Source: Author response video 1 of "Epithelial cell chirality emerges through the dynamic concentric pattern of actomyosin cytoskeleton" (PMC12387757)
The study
The authors culture isolated human Caco-2 cells (colorectal carcinoma line) on coated glass, film the nucleus, cytoplasm and cytoskeleton, and use inhibitors, siRNA and a physical model to ask how cell-scale chirality arises.

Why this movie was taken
It was supplied with the reply to reviewers; its caption gives no details, so its exact purpose and any treatment are unsure. Left panel: differential interference contrast (DIC). Right panel: red fluorescence, most likely Lifeact-RFP (F-actin), as in the paper's similar movies. A line with round ends is drawn in each panel (red left, yellow right); in the paper such lines join two tracked landmarks of the nucleus. The printed clock runs from 0 to 420 min in the usable frames; similar movies were taken every 15 min as projections of 7 planes 0.5 µm apart. Scale bar unlabelled, probably 20 µm as in similar movies.

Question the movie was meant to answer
How, if at all, do the nucleus, cytoplasm, cell outline and actin change over time in this cell?

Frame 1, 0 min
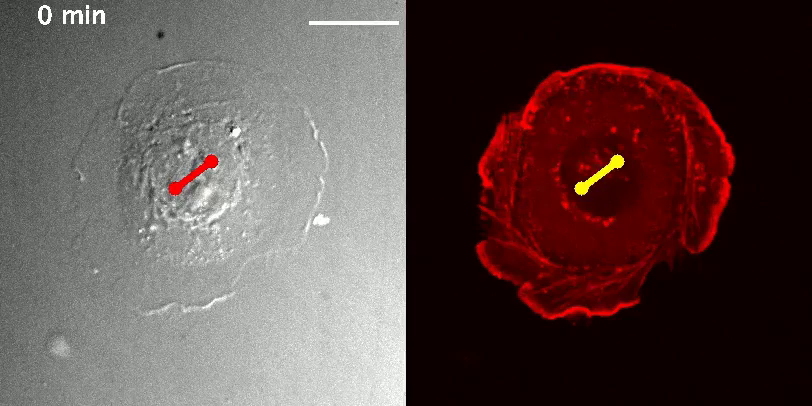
A single Caco-2 cell, with no neighbours to orient it, has spread on glass into a nearly round, flattened shape. Thin protrusions surround a thicker centre where DIC shows organelle-rich, granular cytoplasm packed around the nucleus. The fluorescence is Lifeact-RFP, reporting F-actin: the same recording appears as the paper's Video 1, whose caption names no treatment. It is strongest along the outer rim of several separate lobes, as expected where Arp2/3-branched actin polymerises against the membrane in lamellipodia. Inside these lobes, actin bundles form a roughly continuous frame around the cell body, curving along its lower border and running straighter along its sides; these are probably contractile arcs and stress fibres containing myosin II, which is not labelled here. The central region has only diffuse signal and scattered puncta, some lining the nucleus, perhaps vesicle-associated actin; the nucleus itself excludes the probe.

In other spread cells, rim actin flows inward and myosin pulls on it, and filaments turned by formins as they grow may build up torque, giving possible sources of a handed swirl (PMC9922260). The experiment asks whether such forces turn the nucleus and cytoplasm in a consistent direction, and the line, probably joining two nuclear landmarks, provides the starting angle. The cell is well spread, with lobes on several sides and no single dominant front, but one frame cannot reveal rotation or flow.

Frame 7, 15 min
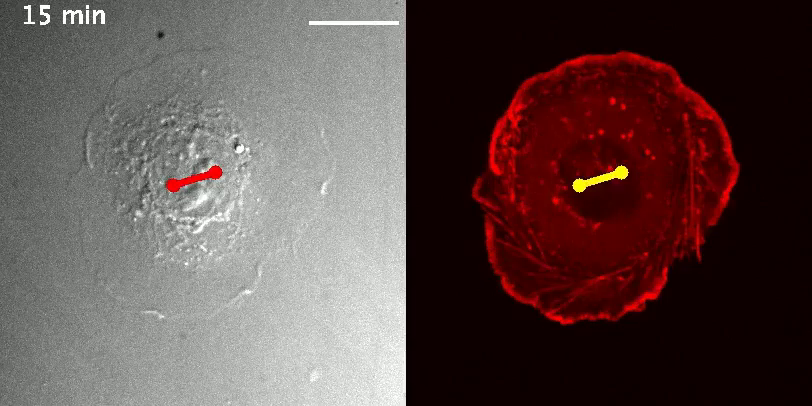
The nucleus has begun to turn clockwise as displayed. The line joining its probable landmarks swings about 20° in 15 min, but the nucleus's own internal texture turns only about 10°, so the exact angle is uncertain; its centre shifts by only about 1 µm, so this is rotation more than translocation. The cytoplasm seems to be carried along. A bright granule beside the nucleus shifts in the same sense, by about 10°, and the puncta lining the nucleus's lower border also move clockwise. This suggests that the nucleus is coupled to the surrounding cytoplasm, probably through a circulating actomyosin layer or cytoskeletal links, although one interval cannot establish a persistent bias.

The periphery remodels without an obvious matching turn. The lower-left lobes join into a more continuous actin-rich edge, the upper margin advances, and the left lobe is reduced to a small tip. Local Arp2/3-driven protrusion and retraction probably explain this. Peripheral bundles persist along the right side, and oblique ones run inward from the lower-left edge, perhaps anchored at adhesions while the interior moves past them.

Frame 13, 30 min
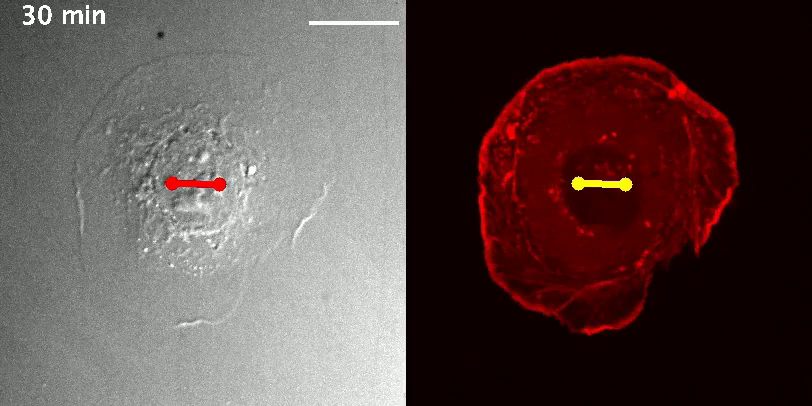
The nucleus keeps turning clockwise: its landmark line swings another 18°, making 38° in 30 min, and its internal texture turns by about 22°, roughly 32° in all. At 15 min the line lay exactly halfway between its two neighbours, so that position was probably interpolated rather than tracked, and the line alone cannot show a constant rate. The cytoplasm keeps pace. The bright granule sweeps about 17–18° around the nucleus, and actin puncta along the nucleus's lower-left border shift by a broadly similar angle. This strengthens the case for nucleus and perinuclear cytoplasm turning together, with a sustained torque more likely than a random jostle. A circulating actomyosin layer is a plausible source, but these frames do not resolve one. The nucleus also drifts 1–2 µm toward the lower edge.

The periphery does not turn with them. The left tip merges into a smooth, advancing margin, while the lower-right edge retracts and deepens the cleft between two lobes, consistent with local protrusion and contraction. Many oblique lower-left bundles fade, yet one crossing the lower lobe persists, probably adhesion-anchored. Rotation therefore continues while these bundles remodel.

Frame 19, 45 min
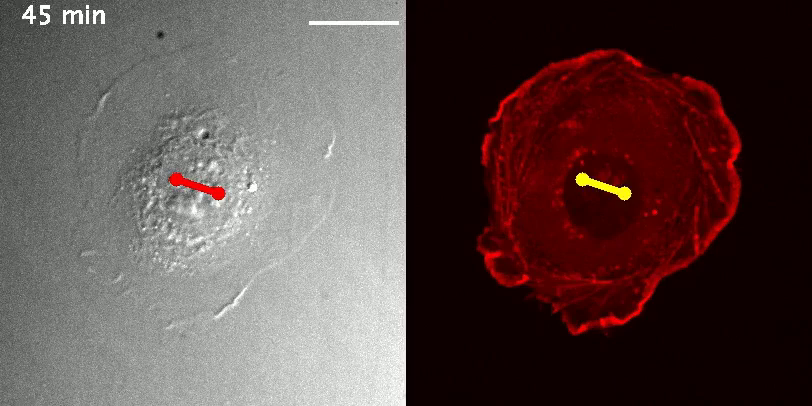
The nucleus keeps turning clockwise: its landmark line swings another 17° and its internal texture about 18°, for roughly 50–55° in 45 min. It does not stay put, drifting about 1.5 µm more toward the lower edge and about 4 µm since the start, so slow translocation accompanies the rotation. The bright granule moves around the nucleus by about 11–15°, so the perinuclear cytoplasm is still turning with it. Some actin puncta at the lower-left nuclear border fit the same rotation, but others cannot be matched confidently. Three intervals in the same sense favour a persistent torque.

The edge meanwhile reorganises locally. The smooth lower-left margin withdraws, leaving small actin-rimmed loops, whereas the lower-right margin advances and largely fills the cleft between the right and lower lobes. Several edge-parallel actin bundles become prominent along the left side, and the long bundle crossing the lower lobe gives way to a flatter bundle with finer fibres. Myosin contraction probably compacts actin as lamellipodia retract. Rotation continues through this remodelling, so it probably does not depend on any one lobe or peripheral bundle.

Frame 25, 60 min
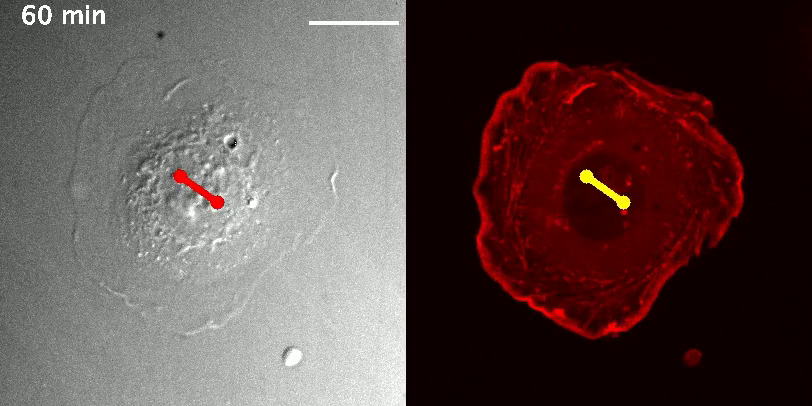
The nucleus keeps turning clockwise, nearly in place: its landmark line swings another 17° or so, for about 72° in the first hour, while its internal texture turns about 12°, for about 62°. The bright granule travels around it by about 15°. A vacuole-like body above the nucleus, probably the same one in both frames, moves farther, roughly 25–30°. The cytoplasm is therefore not simply dragged along by the nucleus as one rigid disc; here part of it may even lead, as expected if a circulating cytoskeletal layer carries the nucleus.

The edge has reversed its local pattern. The left and lower-left lamellipodium pushes out again as a continuous actin-rich rim, and the small loops there are gone. The upper-right margin pulls in, leaving layered edge-parallel bundles, and part of the lower-right edge becomes ragged. A short actin-rich arc inside the upper-left margin coincides with a DIC ridge, so it is probably a membrane ruffle. The continued turning again argues against protrusion at one site driving rotation.

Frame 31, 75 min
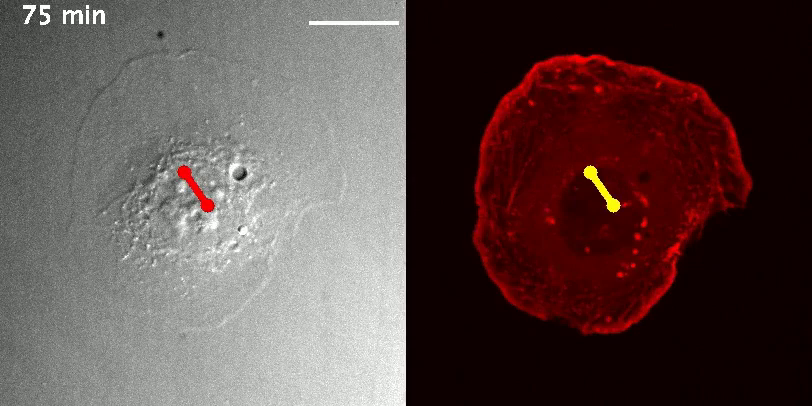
The nucleus approaches or passes a quarter-turn clockwise: its landmark line swings another 20°, for about 92° in 75 min, while its internal texture gives about 16° and nearly 80°. It also moves about 3 µm toward the lower edge, so that it now lies clearly below its starting place. The vacuole-like body and bright granule both move clockwise around it by roughly 15–20°, and two small Lifeact-poor spots track the same paths. The vacuole's apparent lead at 60 min is therefore not clearly repeated. Nucleus and perinuclear cytoplasm again turn largely together, with the torque probably sustained through the shift.

A curved row of actin-rich puncta becomes conspicuous along the nucleus's right and lower-right side. Some may be puncta carried from its upper right, but brightening or a change of focus could also contribute, so they are weak tracers.

The upper-right margin switches from retraction to protrusion: a smooth actin-rich rim replaces its layered bundles, leaving finer fibres behind. The lower-right edge collapses inward, reopening a cleft lined by clumped actin, probably through local adhesion release and myosin contraction. The interior keeps turning through these opposite edge responses.

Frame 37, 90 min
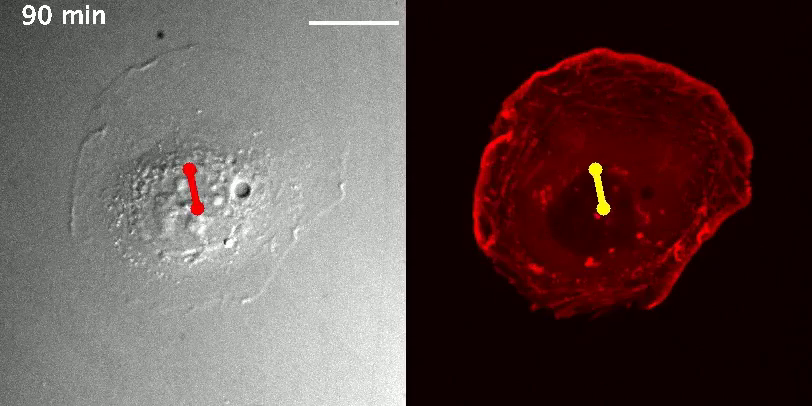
The nucleus continues turning clockwise: its landmark line swings about 23°, for roughly 115° in 90 min, but its internal texture turns only about 16°, for about 95°, so the line probably overstates the angle here. The vacuole-like body and the bright granule each move around it by nearly 20°, so cytoplasm and nucleus stay in step. Actin-rich puncta on opposite sides of the nucleus fit the same circulation: those on the left shift upward while those on the right move round toward its lower side. This supports cytoplasm circling with the nucleus rather than flowing past it in one direction.

The lower lobe loses its smooth lamellipodial rim and retracts, exposing flat, overlapping actin bundles with ragged ends. Arp2/3-driven protrusion there has probably given way to myosin contraction against remaining adhesions. Beside it, the lower-right cleft fills in behind a straighter actin-rich edge, and a notch forms at the upper left. The interior maintains its turning despite this substantial loss of lower lamellipodium, further weakening any dependence on one protrusion.

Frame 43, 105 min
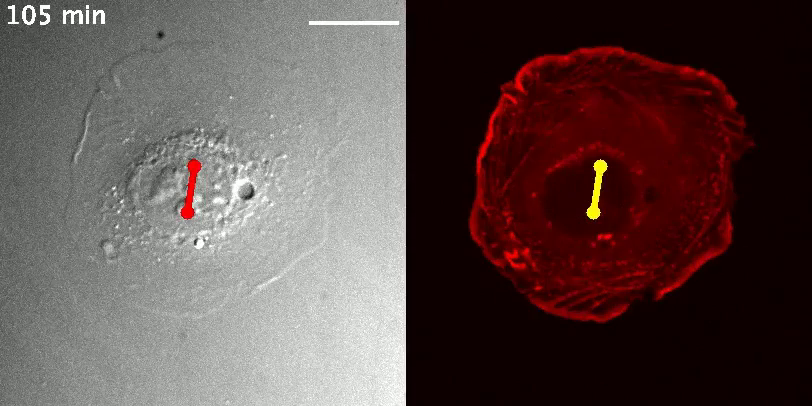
The nucleus keeps turning clockwise. Its landmark line swings about 20°, for about 136° in 105 min, but its internal texture turns nearer 30°, for roughly 125°, and the bright granule sweeps about the same 30° beneath it with Lifeact-rich puncta. The nucleus and this part of the cytoplasm therefore turn together, while the nucleus shifts about 3 µm up and to the left, reversing its earlier drift. The vacuole-like body on the right lags, advancing only about 0–15° depending on where the nuclear centre is placed. The cytoplasm may be a deformable layer sheared locally around the nucleus, with the vacuole perhaps slowed by tethering or by sitting at a different height. Puncta now line the upper-left nuclear border; some may have come up from the left, but a focus change could also reveal them.

The lower lobe rebuilds a smooth actin-rich rim, with parallel oblique bundles behind it, so its retraction was temporary. The right edge loses its continuous rim and becomes frayed, while the upper-left notch develops curled actin ridges, probably ruffles. Rotation again persists through this local switching.

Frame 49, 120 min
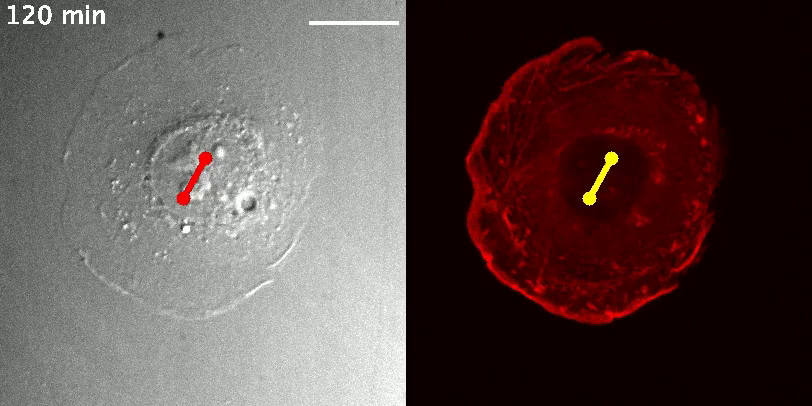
The nucleus keeps turning clockwise, its landmark line swinging about 20° to bring the total to roughly 156° in two hours; its internal texture again turns nearer 30°, for a similar total. The nucleus also moves about 5 µm, toward the upper edge and to the right. The cytoplasm stays coupled: the bright granule passes about 30° beneath the nucleus, and the vacuole-like body descends on its right by a similar angle, so its lag at 105 min was brief or partly a centring error, weakening the case for lasting shear or tethering. The Lifeact-rich puncta from the upper-left nuclear border now appear to lie across its top and upper right, fitting the same circulation.

The right margin retracts by several micrometres, leaving actin clumps inside a faint edge, as expected if adhesions release and actomyosin contracts. The upper-left notch fills with a protruding lobe crossed by thin, straight bundles. The lower lobe keeps its rim, but its oblique bundles break up into short clumps and puncta. Rotation therefore outlasts these bundles too, favouring a torque generated elsewhere or across the whole cell.

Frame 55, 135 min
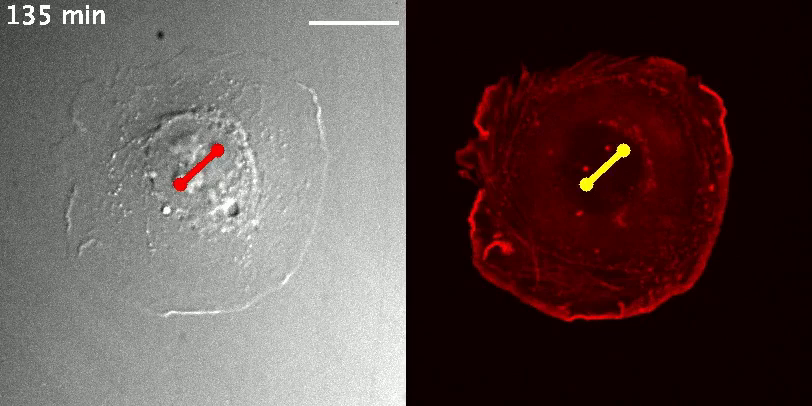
The nucleus completes nearly a half-turn: its landmark line swings another 18° or so clockwise, for about 174° in 135 min, and its internal texture agrees closely, while it drifts 2–3 µm further toward the upper edge. Allowing for that drift, the bright granule and the vacuole-like body each travel about 20° around the nucleus. Two Lifeact-rich patches on its right and lower right move by a similar angle. The perinuclear layer thus turns almost as a unit here, weakening the case for the lasting shear suggested at 105 min. A few bright puncta now appear over or near the nucleus, possibly revealed by focus, so they are poor tracers.

The right margin rebuilds a continuous actin-rich rim, probably by renewed Arp2/3-driven protrusion. The upper-left lobe loses its rim and retracts, leaving spiky bundles, and a curled, probable ruffle forms at the lower left. Edge-parallel bundles now frame much of the interior, probably contractile arcs. They could help transmit torque, but their own circulation is not resolved.

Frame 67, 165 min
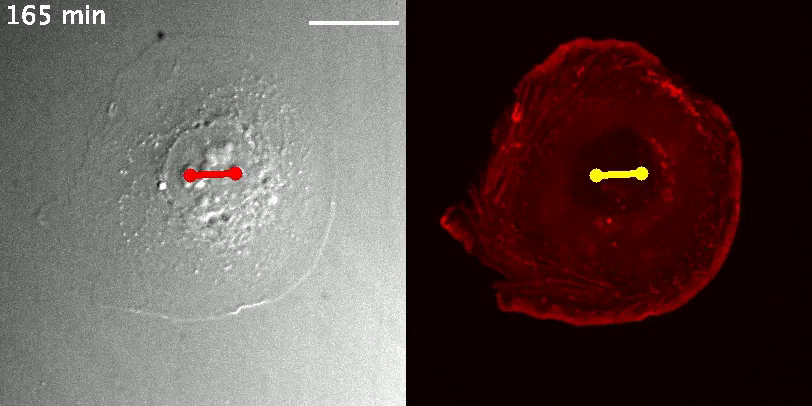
The nucleus turns past a half-turn without slowing. Its landmark line and its internal texture both swing about 20° clockwise in each 15 min, for roughly 210–214° in 165 min, while its centre drifts about 3 µm rightward, reversing none of the rotation. The bright granule circles it by about 40°, and Lifeact-rich puncta pass beneath it in the same sense. The vacuole-like body also moves toward its underside, though its final match is uncertain. Nucleus and perinuclear layer therefore remain coupled while the whole interior shifts, consistent with torque and translocation being separable.

The periphery changes more drastically. The lower-left margin first smooths into a rim, then collapses, leaving a cleft between a pointed actin-rich lobe and the lower lamellipodium; local adhesion release and contraction are likely. The upper-left margin spreads outward by several micrometres over the same later period, with bundles behind it aligned along the flank. The right rim persists. Steady turning through this loss of outline symmetry suggests that torque does not require a round cell edge.

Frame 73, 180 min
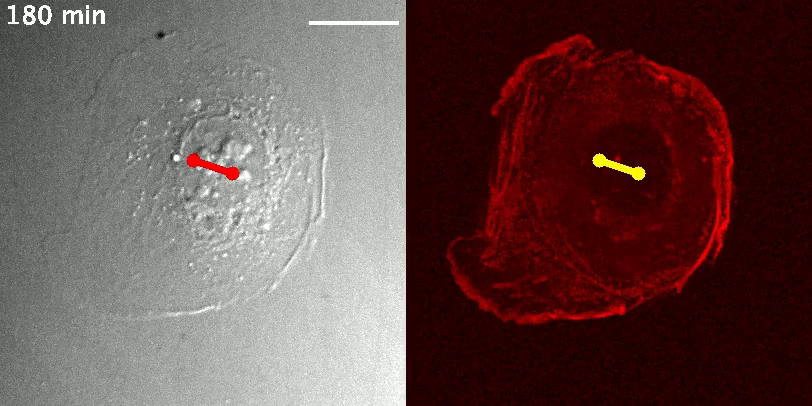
The nucleus keeps turning clockwise at the same pace: its landmark line swings about 21° and its internal texture about 22°, for roughly 235° in three hours. The bright granule circles about 25–30°, passing up the nucleus's left side, so the perinuclear layer still turns with it. The nucleus also shifts, but its outline and landmarks disagree on the direction, which leaves this drift uncertain.

The cell edge again rebuilds locally. The lower-left cleft closes as a broad lobe with a continuous actin-rich rim spreads across it, probably by Arp2/3-driven protrusion, while the left flank behind it straightens along lengthwise bundles. The upper margin opens a ragged notch. The right margin pulls in by 1–2 µm, leaving stacked edge-parallel bundles that coincide with DIC ridges, as expected if myosin compacts a retracting lamella.

A thin actin arc now links the lower-left interior to the right-hand bundles, partly enclosing the turning zone. It is probably a contractile boundary, although higher display contrast may simply reveal it, and its own rotation is not resolved.

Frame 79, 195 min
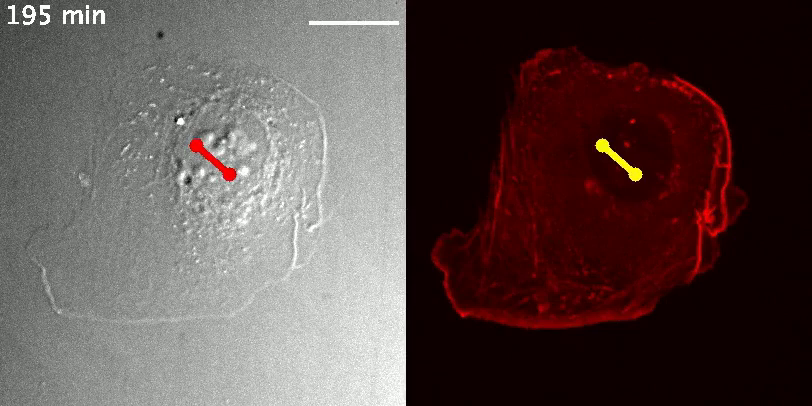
The nucleus keeps turning clockwise. Its landmark line swings about 23°, for roughly 258° in 195 min, but its internal texture turns only about 14°, so a faster turn is not supported. It also moves about 2–3 µm toward the upper edge. Allowing for that, the bright granule climbs the nucleus's left side by about 25°, and a Lifeact-rich patch at the lower-left nuclear border, probably the same one, follows by nearly 20°. The perinuclear layer therefore stays coupled through another shift of the nucleus.

The periphery reorganises strongly. On the right, the stacked bundles give way to a kinked, broken edge: part pulls inward by several micrometres, a star-shaped actin cluster forms, and a thin flap pushes out beside it. Myosin contraction with uneven adhesion release probably buckles the bundles there. The upper-left rim retracts, while the lower lobe spreads leftward behind an actin-rich rim. The thin arc beneath the turning zone is no longer distinct, although dimmer display could hide it. Rotation persists despite the right-hand bundles breaking, so their continuity seems unnecessary for it.

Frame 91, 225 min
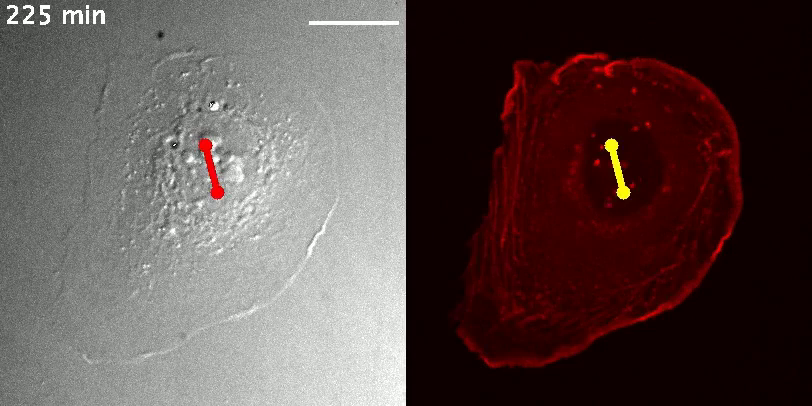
The nucleus keeps turning clockwise: its landmark line swings about 17–18° in each 15 min, for roughly 292° in 225 min, while its internal texture turns faster, about 46° over the half hour. It also shifts 3–4 µm toward the lower edge late in the interval. The bright granule passes from the upper-left of the nucleus to directly above it, about 45–50° of travel, so it matches the nuclear texture and does not clearly lead. A dark-centred body on the left, perhaps the vacuole-like one, goes farther, about 60°, and a Lifeact-rich patch also climbs the left border. Nucleus and adjacent cytoplasm thus stay coupled, although the dark body's extra travel leaves room for local shear.

The broken right edge recovers within the first 15 min. Its star-shaped actin cluster disappears and a smooth rim spreads several micrometres outward, leaving a thin bundle inside. The lower margin then advances, probably by Arp2/3-driven protrusion, while the lower-left tip pulls in. Long parallel bundles, probably contractile stress fibres, line the straight left flank, and ruffle-like folds form above. The cell becomes D-shaped, yet its handed rotation continues.

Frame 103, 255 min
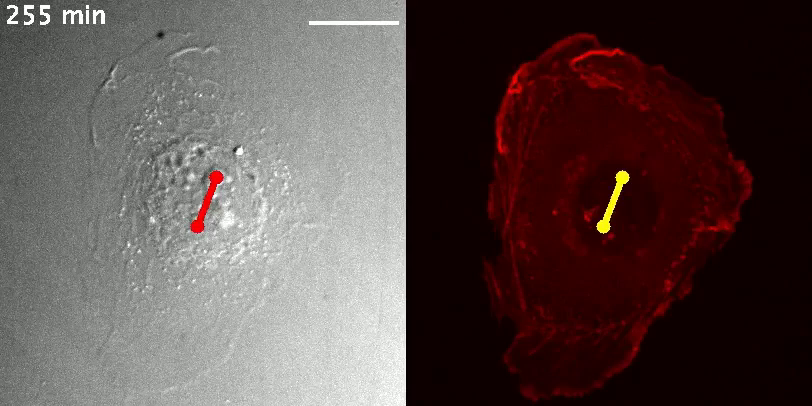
The nucleus keeps turning clockwise as it moves: its landmark line and internal texture both swing about 18–19° in each 15 min, for roughly 328° in 255 min, while its outline travels about 9 µm toward the lower edge. A fixed speck outside the cell stays put, so this shift is real. Allowing for it, the bright granule circles by about 30°, and a Lifeact-rich punctum below the nucleus moves to its lower left. The granule falls behind by less than about 10°, within the error of placing a moving centre. The coupled interior is probably being repositioned as cell shape and internal tension change, without losing its torque.

The cell lengthens from its D shape. The upper margin advances first, then the lower lobe narrows and extends as the lower-left tip pulls in. A curled actin arc matching a DIC ridge, probably a ruffle, forms behind the upper edge. The smooth right rim breaks into a frayed, pointed margin, and the left-flank bundles thin, perhaps as adhesions release. Rotation outlasts these bundles too.

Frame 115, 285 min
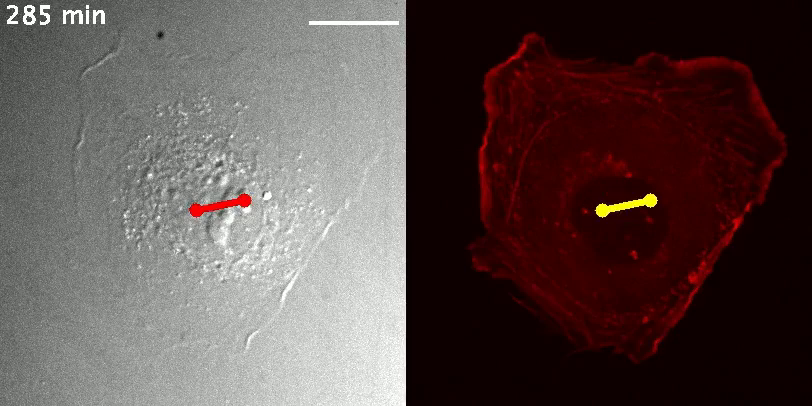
The nucleus completes about one full turn, its total reaching roughly 375–385° in 285 min. Its landmark line swings about 57° over the half hour, which suggests a burst of speed, but its internal texture turns only about 44°, and a bright elongated nuclear body rotates visibly in the same sense. The bright granule circles by about 40–45°, and a Lifeact-rich patch, probably the same one, moves by a similar angle from the nucleus's upper left to its top. Nucleus and surrounding layer therefore still turn together, and the line's extra swing is probably error in placing its landmarks rather than slip.

The elongated outline becomes polygonal. The lower lobe retracts by several micrometres while the upper-right corner spreads behind a Lifeact-rich rim, probably by Arp2/3-driven growth. The upper ruffle disappears, and the left margin advances later. The lower-right edge straightens into a Lifeact-rich border matching a DIC ridge, probably a contractile bundle held between adhesions. New oblique and edge-parallel fibres fill the upper-right lamella. A curved bundle partly frames the turning interior, though its own circulation remains unresolved.

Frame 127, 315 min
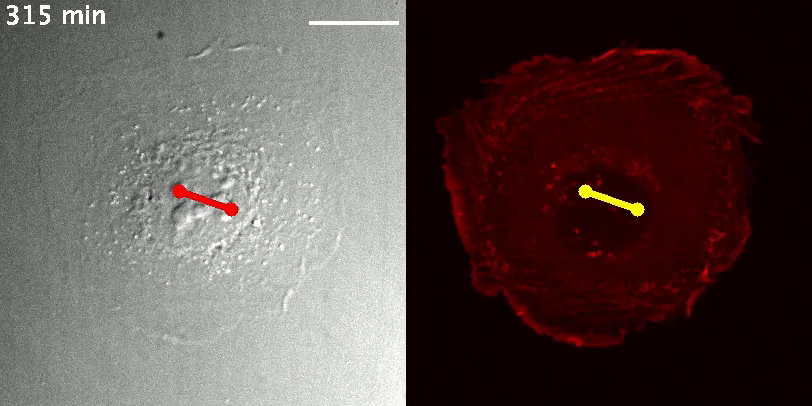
The nucleus keeps turning clockwise. Its landmark line swings only about 31° over the half hour, for roughly 416° in 315 min, but its internal texture turns about 44°, as much as in the previous half hour, so a real slowing is not supported. The nucleus also shifts about 4 µm leftward. The bright granule travels roughly 35° around the nucleus, so nucleus and perinuclear cytoplasm still turn broadly together. Lifeact-rich puncta on the nucleus's left side probably climb with this circulation.

The polygonal cell rounds up in outline. The straight lower-right border breaks into curved pieces as the membrane bulges past it, probably after adhesion release and renewed protrusion. The pointed upper-left corner retracts, then the left margin advances by several micrometres and the lower lobe spreads behind an actin-rich rim. Layered bundles, probably contractile arcs, gather along the upper margin. The curved bundle beside the left interior disappears, so rotation does not require it. Rounder shape brings no faster turning, suggesting that outline alone does not set the speed.

